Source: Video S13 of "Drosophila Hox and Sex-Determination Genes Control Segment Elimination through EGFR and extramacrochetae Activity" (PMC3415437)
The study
Adult Drosophila females have a seventh abdominal segment (A7) and adult males do not. The authors film living pupae and use mutants to ask how Hox genes, sex-determination genes and other genes affect the cells of male A7. The abdominal epidermis contains large polytenic larval epidermal cells and small diploid histoblasts, the precursors of the adult cuticle.

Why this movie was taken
To look at the role of extramacrochetae (emc), which encodes an HLH protein. It shows a male pupa homozygous for the mutation emcP5C, also carrying en-Gal4 UAS-GFP and His2A-RFP; Video S12 is the wild-type comparison. Green marks posterior compartments (engrailed expression); red marks nuclei. Moving macrophages or hemocytes have a strong red signal and can hide histoblasts. Single panel; posterior is at the top, with the genitalia there. Confocal maximum projections, about 10 min apart, from about 36 to 48 h after puparium formation (61 frames would be about 10 h, so times are approximate). No scale given.

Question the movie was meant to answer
In a male pupa with mutant emc, what happens over time to the cells and green bands of the posterior abdomen?

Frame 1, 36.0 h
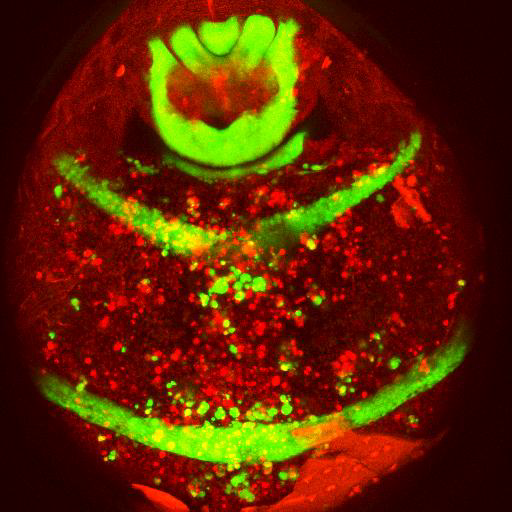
The posterior abdomen is replacing its larval epidermis. Normally, small diploid histoblasts multiply and spread while the large polytenic larval cells are extruded basally and engulfed by hemocytes, leaving a sheet of histoblasts that makes the adult cuticle. In males A7 is also eliminated, under the Hox gene Abdominal-B and the sex-determination pathway. Emc, an HLH protein without a basic domain, binds bHLH factors and keeps them off DNA. This emc mutant tests whether A7 cells need it to disappear.

At 36 h, en-GFP marks a ring of genital tissue with a thin arc beside it, then two abdominal bands. The first band is probably A6p, because the band with the same layout in the wild-type movie is the A6p that finally meets the genitalia; the next is then A5p. A7 should therefore be the strip between the arc and the A6p band. It holds no continuous en-GFP stripe, only small GFP-filled bodies, perhaps remnants of A7p or larval debris. A5p is continuous across the midline, whereas A6p is a V whose halves are separated by a dim, grainy gap.

Rounded GFP-filled bodies cluster along the midline and behind A5p, probably fragments of engrailed-expressing larval cells, some inside hemocytes. Numerous His2A-RFP bodies, many likely hemocytes, hide histoblasts, so A7 is present but its cells cannot be counted.

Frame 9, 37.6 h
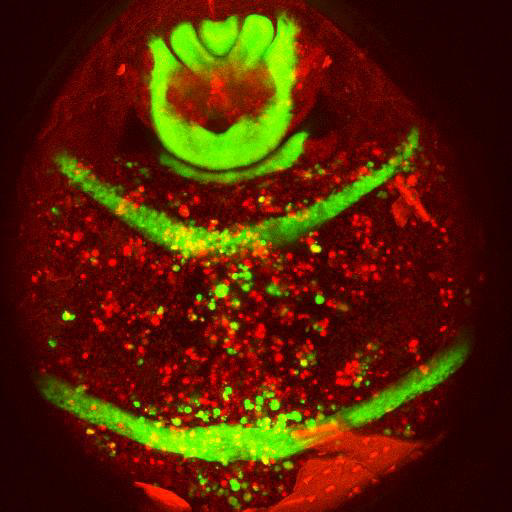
The A6 posterior compartment has closed across the midline, as the two halves of its en-GFP band are now joined. A thin, speckled strand bridged the gap at about 36.6 to 36.8 h and thickened over the following hour, although the junction is still grainier than the flanks. The likeliest cause is that posterior-compartment histoblasts from the left and right nests met as the last larval cells between them were removed. Hemocytes overlying the junction could also have masked some of it earlier, so the exact time of fusion is uncertain.

The GFP-filled bodies anterior to the junction have loosened from a tight cluster into fewer, scattered ones, consistent with hemocytes carrying off and digesting larval remains.

Behind this band the mutant A7 strip is still wide, but it has lost about a tenth of its length at the midline because the genital arc has begun to edge toward a stationary A6p. This is slow: the wild-type strip shortens by about a third over the same interval. It does not yet show whether A7 will persist.

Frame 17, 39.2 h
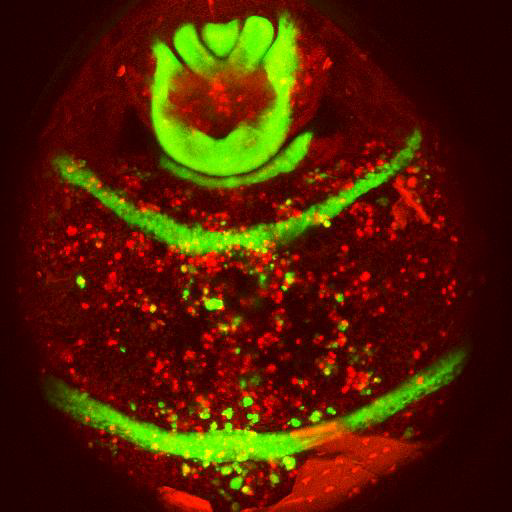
The A6 posterior compartment is consolidating at the midline. The en-GFP band now runs through it without a break, and the grainy, mixed GFP and His2A-RFP bodies that covered the junction have thinned gradually. Many RFP-positive bodies now sit just along its anterior edge, probably hemocytes finishing off larval remains there. Their departure from the band supports the earlier suspicion that overlying cells hid part of the junction, and it strengthens the case for an intact sheet of histoblasts underneath.

Clearance continues in A6: GFP-filled bodies near the midline are fewer, and a large one has drifted slightly anteriorly and become elongated, as expected if a mobile hemocyte carries it, though two bodies touching could look the same. Those beside A5p have also thinned out.

The A7 strip keeps shortening slowly, to about four fifths of its starting length at the midline, as the genital arc advances and A6p stays put. Loss of some A7 cells could draw the genitalia forward, and so could tissue contraction; individual histoblasts remain unresolved.

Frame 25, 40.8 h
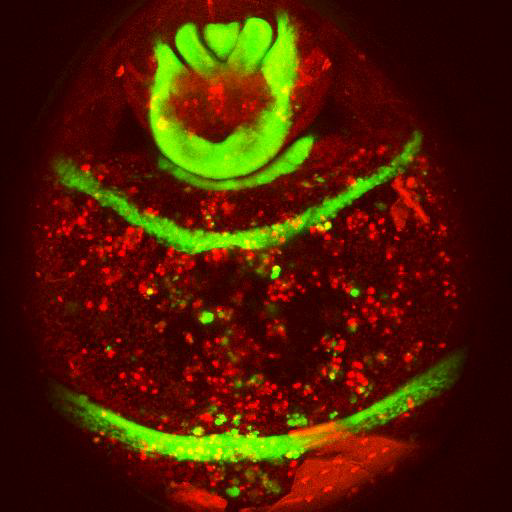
The A6 posterior compartment is refining into a thin, continuous band while hemocytes finish clearing around it. The weak en-GFP stretch just to one side of the midline filled in by about 40.0 h, and the band's anterior edge then became smooth and sharp. Histoblasts probably closed the last irregularities there, although departing hemocytes could also have uncovered cells already present. The band looks somewhat narrower near the midline, through tighter packing of histoblasts, loss of grainy debris or slow cell loss.

The mutant A7 strip almost stops shortening in this interval: the distance from the genital arc to A6p changes by only a few per cent. So its elimination is not progressing visibly, although loss of scattered cells would be missed.

Hemocytes have gathered at the midline of A7 while thinning along A6p's anterior edge. The large GFP-filled body has rounded up while drifting anteriorly, and the bodies posterior to A5p are fewer and dimmer. This fits continuing digestion of larval remains, perhaps helped by GFP quenching in acidic phagosomes.

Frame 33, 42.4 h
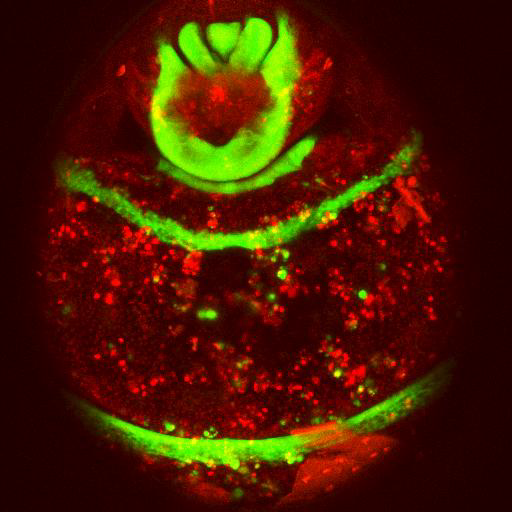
The mutant A7 still holds most of its territory while hemocytes keep clearing the midline of A6. The strip between the genital arc and A6p is about three quarters of its original midline length, having lost only a little in this interval, so A7 is shrinking slowly at most. The A6p band stays continuous and has narrowed slightly, probably by closer packing of its cells or loss of debris. The ends of both bands dim slightly, more likely from curvature or depth than from local cell loss.

Just anterior to A6p, hemocytes have gradually left the midline, opening a dark patch with a few still packed along its side. The band's edge bows gently around this patch. Histoblasts with weak His2A-RFP could occupy it, or a last larval remnant; its tissue cannot be resolved.

The A5p band has lost many of its overlying grains and neighbouring GFP-filled bodies, as expected when hemocytes carry off or digest larval remains. The large GFP-filled body in A6 lengthened, blurred and then brightened again with little net travel, suggesting movement in depth. Its dimming therefore was not lasting GFP quenching.

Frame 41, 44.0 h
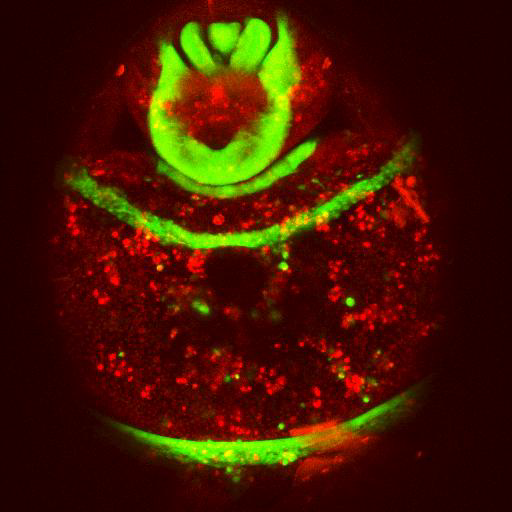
The mutant A7 persists at eight hours as a strip about two thirds of its original midline length. It continues to shorten slowly because the genital arc advances while A6p stays in place. In the wild-type movie the genitalia advance onto a stationary A6p too, but by this time they have closed most of the strip, so loss of emc probably slows or limits A7 removal. The A6p band remains continuous.

Just anterior to A6p, the hemocyte-free midline patch has widened into a rounded, clearly bounded area, with hemocytes and GFP-filled debris lined up along its sides. Something there may exclude hemocytes, perhaps an underlying organ pressed against the epidermis or a last unlabelled larval remnant, or they may have moved toward remaining debris. RFP-positive bodies still overlie the flanks of the A6p band, so hemocytes are probably still patrolling there, though dying cells cannot be excluded.

Debris beside A5p keeps dwindling, and the remaining GFP-filled bodies drift and turn, consistent with carriage by hemocytes. The A5p band's ends and the surrounding nuclei fade together, which fits a change in depth or tilt better than cell loss.

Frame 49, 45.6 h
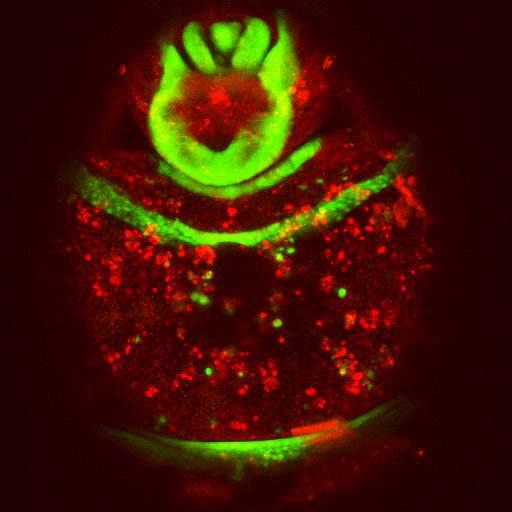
The mutant A7 remains as a clear strip between the genital arc and A6p nearly ten hours into the movie, and its length hardly changed in this interval. Wild-type A7 has almost closed at the midline by the same stage, so the mutant strip is outlasting its normal removal.

The A6 posterior compartment is being reshaped at the midline. Its en-GFP band has thinned modestly there, and its anterior edge bends posteriorly over the hemocyte-free patch, while the flanks stay broad. This fits an underlying structure pressing on the sheet or histoblasts packing along the segment border, although loss of a few midline cells is possible.

Hemocytes have become denser along one flank of A6p, so clearance or patrol continues there. Near A5p, a cluster of GFP-filled fragments emerged beside the band by 44.4 h, changed shape together until 45.0 h, then largely dispersed or left the imaged depth from 45.2 h. One hemocyte carrying several phagosomes would explain this. The A5p band dims and narrows as the lateral nuclei also fade, again suggesting changing depth or tilt rather than cell loss.

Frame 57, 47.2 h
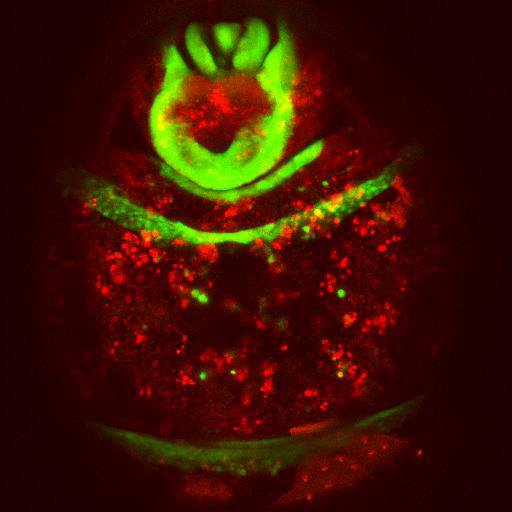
The mutant A7 is shortening again as the movie nears its end. The genital arc has moved closer to A6p, cutting the strip by about a fifth in this interval, to roughly half its original midline length. The flanks shortened less. Loss or contraction of A7 cells, or growth of the genital tissue toward A6p, could each do this. A7 has not been lost, since the arc and A6p remain well separated.

Hemocytes remain crowded along one flank of A6p, and a small group now occupies the midline of A7, where there had been only one or two. They may be removing extruded A7 cells or simply patrolling. Hemocytes still avoid the midline patch anterior to A6p. The paired GFP-filled bodies beside it blurred until about 46.2 h, then sharpened again, which fits a carrier moving in depth; another near the midline faded steadily, through descent or digestion.

The A5p band lost most of its GFP signal gradually, while the adjoining RFP-positive bar, perhaps muscle, dimmed too and a nucleated tissue anterior to A5p became clearer. This favours a depth shift over A5p loss.

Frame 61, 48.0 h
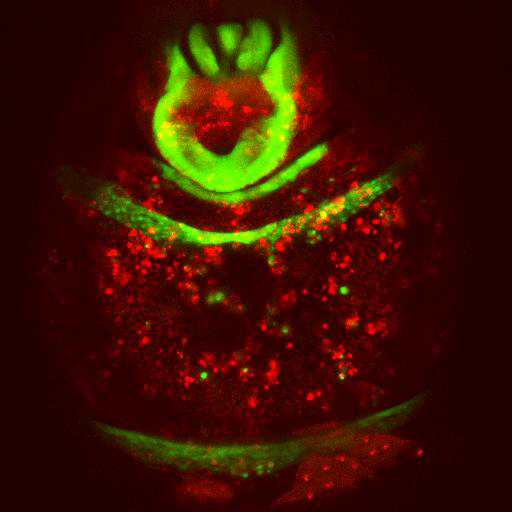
The mutant reaches the end of the movie with part of A7 still present. A strip about half its original midline length separates the genital arc from A6p, and it changed little in the last hour. In the wild-type male this strip closes by about 46 h and A6p meets the genitalia. A7's incomplete loss here therefore fits a role for Emc in that loss, probably by restraining bHLH factors that favour survival or adhesion, although the movie does not report that mechanism. A7 could still be removed after 48 h.

The A6p band is continuous, with a narrow midline and broad, speckled flanks. Hemocytes are still clearing debris: several GFP-filled bodies beside the band's crowded flank changed number and brightness from frame to frame, as expected of phagosomes in a moving hemocyte. The paired bodies beside the midline patch blurred briefly at 47.6 h, sharpened again and shifted toward the midline, again suggesting transport in depth.

Near A5p, the RFP-positive bar faded further while the dim band persisted, favouring a depth change over A5p loss.

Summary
The pupal abdomen swaps epidermis: histoblasts spread as larval cells are extruded and eaten by hemocytes. In wild-type males, A7 histoblasts are later extruded too, until A6p meets the genitalia. By comparison with that movie, the first en-GFP band here is probably A6p, the next A5p, and A7 is the strip between A6p and the thin genital arc.

- 36 to 37.6 h: The halves of A6p joined, probably as histoblasts met across the midline, although overlying hemocytes may have hidden part of the junction.
- To about 42 h: A6p became smooth, while GFP-filled bodies, probably larval debris in hemocytes, became sparser. The A7 strip fell to about three quarters of its midline length.
- From 42 h: Hemocytes left a rounded midline patch anterior to A6p and later crowded one flank.
- To 48 h: The A7 strip shortened to about half at the midline and about two thirds on the flanks, because the genital arc advanced while A6p stayed put. A6p narrowed to roughly half at the midline. A5p dimming probably reflects depth or tilt.

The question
The mutant male keeps part of A7 to 48 h: unlabelled tissue still separates the genital arc from A6p. In the wild type, a strip of similar starting length is reduced to about 40% by 41 h and closed at the midline by about 46 h. Elimination in the mutant is thus slowed or incomplete rather than absent. Larval debris is still cleared, so mutant emc does not visibly block that process.

The movie answers partly. Hemocytes and the projection hide individual histoblasts, so the share of shortening due to extrusion is unknown. The comparison is one pupa each, band identity rests on layout, and removal after 48 h remains possible. A need for Emc in normal A7 elimination is supported; its mechanism is untested.

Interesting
1. Genital arc approaching A6p (36 to 48 h). Extrusion or contraction in A7 may pull the genitalia forward, or genital tissue may extend. The trend is clear, since A6p and a nearby muscle-like structure stay still, but its cause is not. Tracking membrane-labelled cells in emc mutant and wild-type males would separate movement from loss.

2. Hemocyte-free midline patch (42.4 to 48.0 h). Hemocytes line its sides while the A6p band bends over it. A similar, less regular clearing opens in the wild type, so it is probably not caused by loss of emc. An organ such as the heart may press on the epidermis, or a larval remnant may remain. Depth-resolved imaging with heart and cell-junction markers would distinguish these.

3. One-sided hemocyte crowding on a mottled A6p flank (45.6 to 48.0 h). Hemocytes may be removing dying or extruding cells, or merely covering healthy ones. The crowding is clear, but not cell death. A caspase sensor, a hemocyte-specific marker and several pupae would test the cause and whether the side is consistent.

